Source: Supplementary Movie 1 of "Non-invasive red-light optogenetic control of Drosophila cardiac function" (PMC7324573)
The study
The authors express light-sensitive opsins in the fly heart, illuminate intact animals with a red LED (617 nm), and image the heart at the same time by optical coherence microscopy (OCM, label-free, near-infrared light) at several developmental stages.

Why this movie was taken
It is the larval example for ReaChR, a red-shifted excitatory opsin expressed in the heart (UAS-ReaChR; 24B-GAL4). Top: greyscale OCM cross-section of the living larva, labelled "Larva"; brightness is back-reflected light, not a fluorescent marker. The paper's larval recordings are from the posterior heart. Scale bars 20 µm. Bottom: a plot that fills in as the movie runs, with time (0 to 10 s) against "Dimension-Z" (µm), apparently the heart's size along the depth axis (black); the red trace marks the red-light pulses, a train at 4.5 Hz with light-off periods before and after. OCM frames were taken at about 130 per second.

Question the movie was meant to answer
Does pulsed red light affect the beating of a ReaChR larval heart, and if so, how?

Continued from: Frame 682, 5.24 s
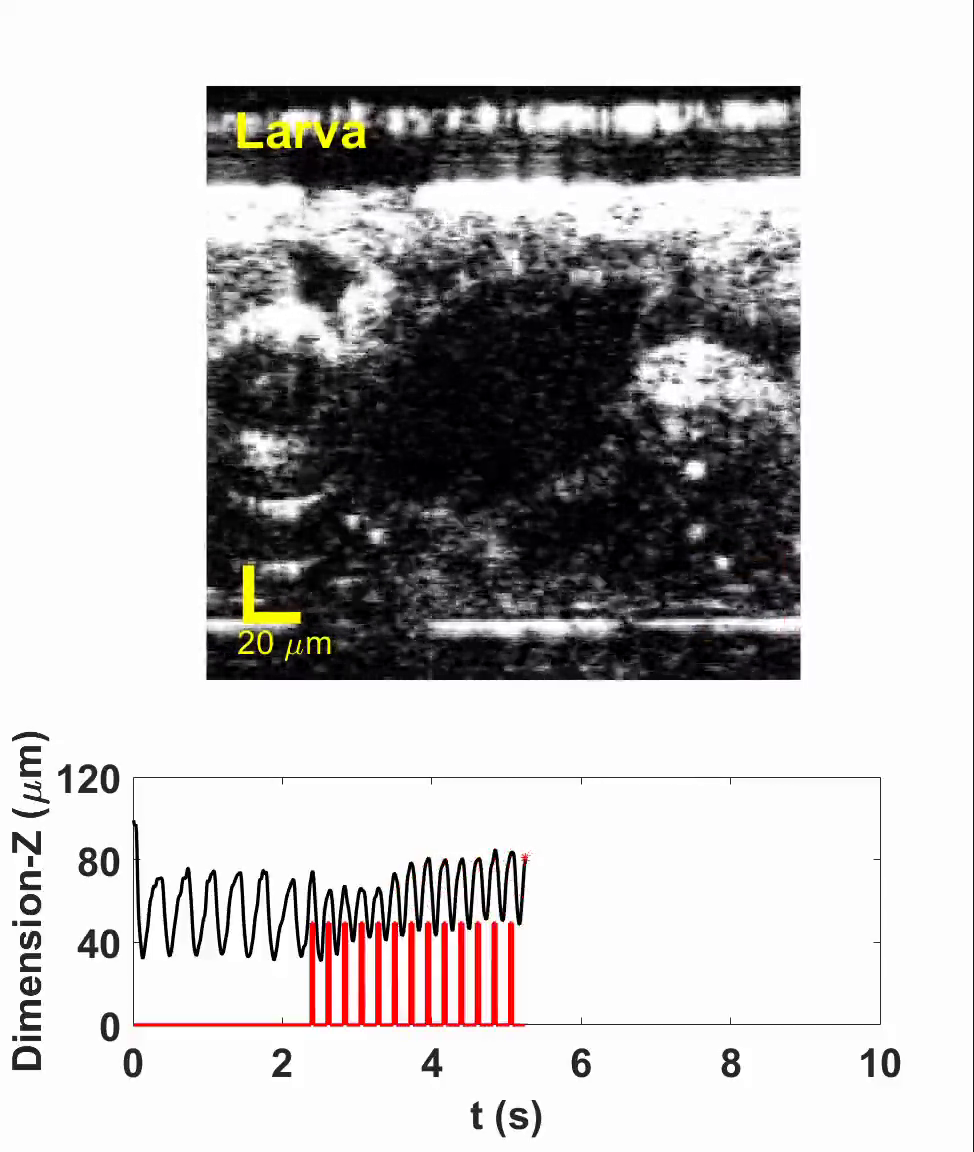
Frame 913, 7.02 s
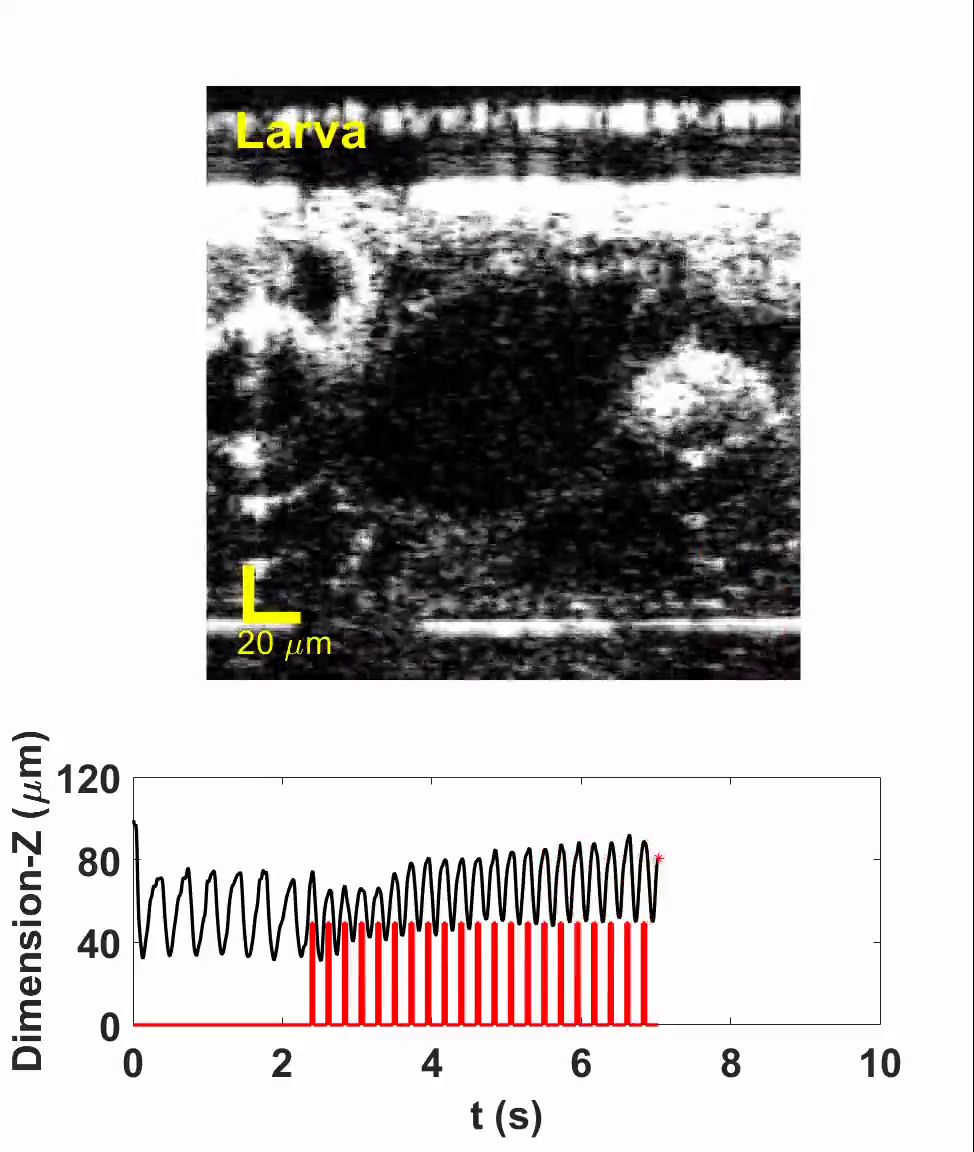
The heart stays captured, with eight more pulses each bringing one contraction, so all 21 have now succeeded. ReaChR current is evidently still bringing the cardiomyocytes to threshold, with no sign of failing capture. In the latest beat the wall stays wide during the light, then closes to a thick ring about 0.13 s after pulse onset.

Filling is what keeps changing. Filled depth creeps from about 83 to 89–92 µm while the troughs level off near 50 µm, so the stroke grows to roughly 40 µm, close to its unstimulated size, though still only about 45% shortening. Weakening systoles alone therefore no longer explain the enlargement; greater filling, perhaps with stretch-enhanced force, fits better. The neighbouring trachea sinks only some 3 µm more, but a changed section remains possible.

Reopening is also quicker: the first 30 µm returns in some 70–80 ms, against 0.10–0.18 s before the light. Faster calcium removal or stronger elastic recoil could contribute; neither is measured here.

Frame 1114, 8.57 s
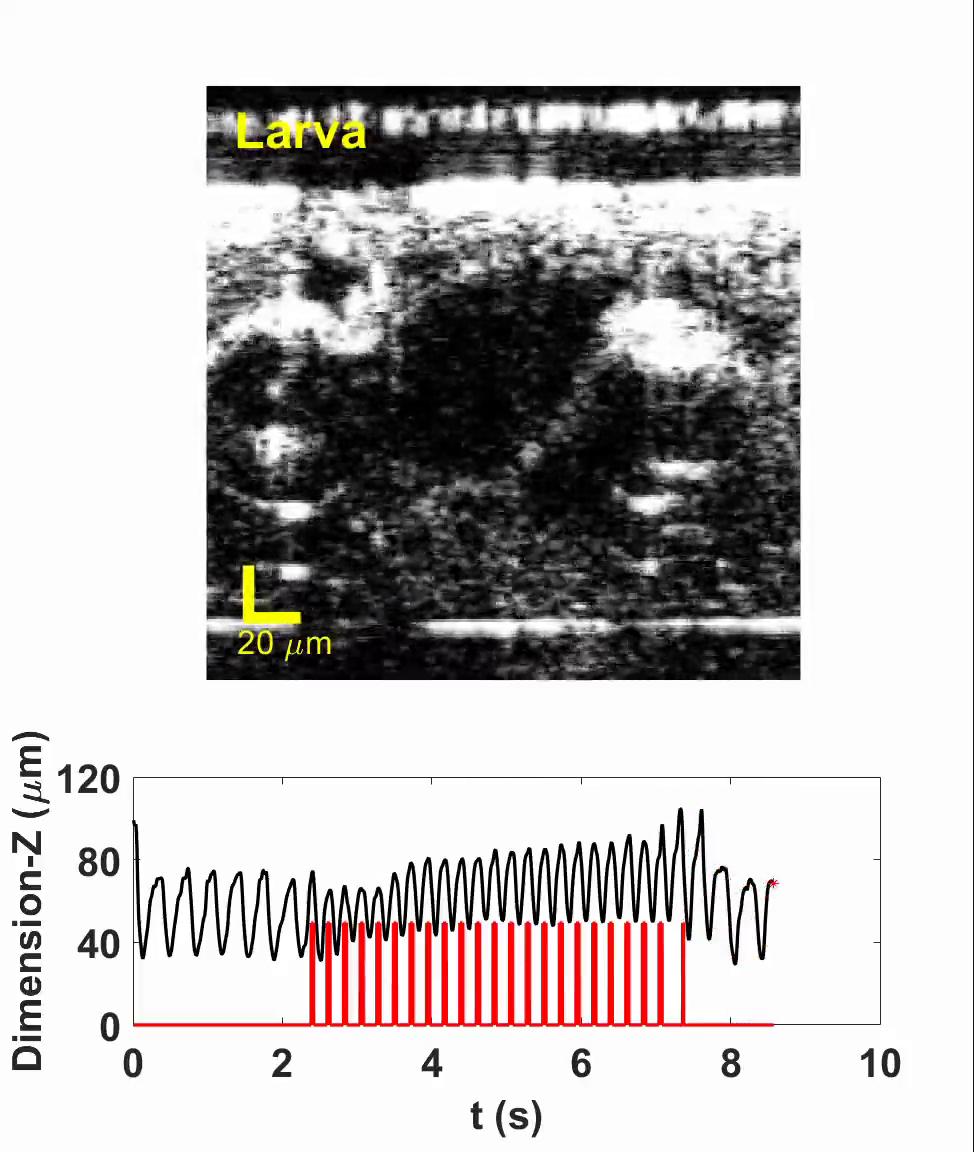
The heart has been released from pacing and has returned to its own rhythm. A 22nd pulse still drives a beat, but the last comes late, 0.32 s afterwards, and is briefer. The heart is already narrowing when it arrives and is smallest about 0.08 s later, too soon for a driven beat, so the native pacemaker probably fired first. From the 22nd beat the intervals run about 0.27, 0.27, 0.35 and 0.36 s, so pacing leaves no pause. ReaChR current is known to decay slowly, with a time constant near 150 ms in neurons (PMC5090658), so a residue could explain the two short intervals.

Filled depth reaches about 104 µm on two successive beats, then falls to about 70 µm with troughs near 30 µm, restoring about 55% shortening. The sunken trachea starts back dorsally about 0.25 s after each of the last two pulses: briefly in the long gap, sinking again after the late pulse, then lastingly from about 7.62 s. It settles near its original depth but closer to the heart. Light-driven muscle therefore probably shapes some of the paced enlargement.

Refilling stays fast without light: the latest beat regains 30 µm in about 0.07 s, then plateaus.

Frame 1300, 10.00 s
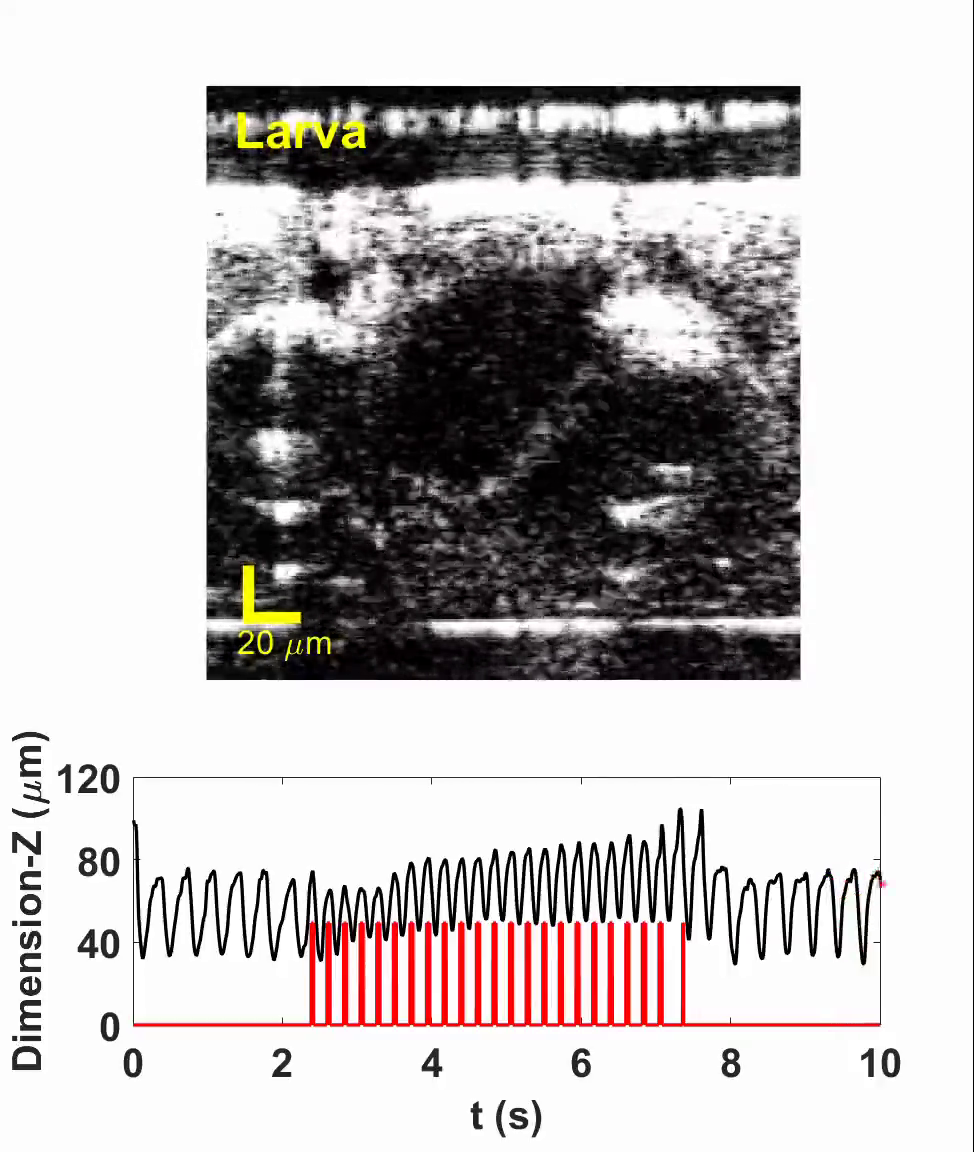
The heart has settled back to its own rhythm and, by the last frame, is starting another beat without light. Since 8.57 s its troughs have come about 0.34 s apart, near 2.9 Hz, and depth cycles between roughly 70–75 and 29–35 µm, so rate and shortening match the start. Refilling does not: the first 30 µm returns in about 0.06–0.10 s, against 0.10–0.18 s before the light, so the heart now waits longer near full depth. Something about its recoil, suspension or section has outlasted the pacing.

The latest beat suggests how capture works. From its narrowest, thick-walled ring, the chamber regains about 40 µm in some 0.09 s, then creeps outward for about 0.1 s before depth drops again to 68 µm. This near-plateau is probably when the pacemaker depolarises slowly toward threshold. ReaChR current would cut such a wait short.

The displaced trachea is back at its starting depth but sits some 14 µm closer to the heart, so its lateral position at least does not set the paced enlargement. The movie supports reversible 1:1 pacing, though an opsin-free control would be needed to attribute it to ReaChR.

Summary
The larval heart is a muscular tube with its own pacemaker. Its cardiomyocytes depolarise and shorten together, the ventral wall rises and the lumen narrows; relaxation and probably elastic recoil then refill it.

Up to about 2.4 s, without light, it beats every 0.35 s or so (2.8 Hz), cycling between roughly 75 and 33 µm deep. The plot's opening 98 µm is not matched by the imaged lumen. From 2.4 s a 4.5 Hz light train takes over, with contractions every 0.22 s, each narrowest about 0.13 s after its pulse. This holds for 22 pulses; the 23rd comes late, when a beat has already begun, so that beat is probably spontaneous. Paced strokes first shrink, then recover as filled depth climbs to about 90 µm, while the troughs stay near 50 µm.

After the last pulse at about 7.35 s, rate and depth return to baseline within about a second and stay there to 10 s, but refilling remains faster than before the light.

The neighbouring presumed trachea sinks about 9 µm within 0.25 s of the first pulse, roughly 20 µm by the end of the train, and returns to its starting depth afterwards. The cuticle stays still, so internal movement or a changed section probably contributes to the measured enlargement.

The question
Yes: pulsed red light drives this heart faster than its own rhythm, one contraction per regular pulse, and the effect on rate reverses. The 1.80 s frame shows the slow unstimulated rhythm, the 7.02 s frame holds 21 consecutive captured beats, and the 10.00 s frame shows the whole sequence, including recovery. The first pulse already advances a beat, which comes about 0.25 s after its predecessor rather than 0.35 s.

The movie answers clearly whether the rate follows light, for one animal and one pulse rate. It answers only partly how: light-evoked depolarisation through ReaChR is the likely mechanism, but no voltage, calcium or opsin-free control is shown. In related work on dissected larvae, blue light sped up 24B hearts carrying another channelrhodopsin but hardly affected the driver-only or opsin-only strains (PMC4758921). Effects on stroke size remain uncertain because surrounding tissue moves too.

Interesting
1. Tissue beside the heart responds to light. The presumed trachea drops at the first pulse, sinks through the train, springs back briefly in the long gap before the last pulse, and is released about 0.27 s after it. Alary muscles, which loop around tracheal branches and attach to the heart's matrix (PMC10822924), or body-wall muscle may hold a partly fused contraction. The coupling is fairly certain, the source is not: in the paper's NpHR larval pacing movie nearby tissue also sinks during red light and partly recovers. Test with heart-only and alary-only drivers, opsin-free larvae and volumetric imaging.

2. Pacing leaves no pause. After the last driven beat the intervals are about 0.27, 0.27, 0.35 and 0.36 s, unlike the overdrive suppression known in mammalian hearts. In the paper's ReaChR early pupa the first interval after the train's last beat is also slightly short, about 0.56 against 0.69 s. Residual ReaChR current or stretch could explain this. Moderately sure; test by varying train length and recording voltage.

3. The heart enlarges while paced. The early pupa does the same, its filled depth rising from about 70 to 95–110 µm and falling back afterwards. Yet here the fullest beats, two in a row from about 104 to 42 µm, come as the train ends, the first while the trachea is springing back, so tissue tension alone does not set depth. Greater inflow or stretch could act too. Low confidence in the cause; test with volumetric imaging and inserted pauses.

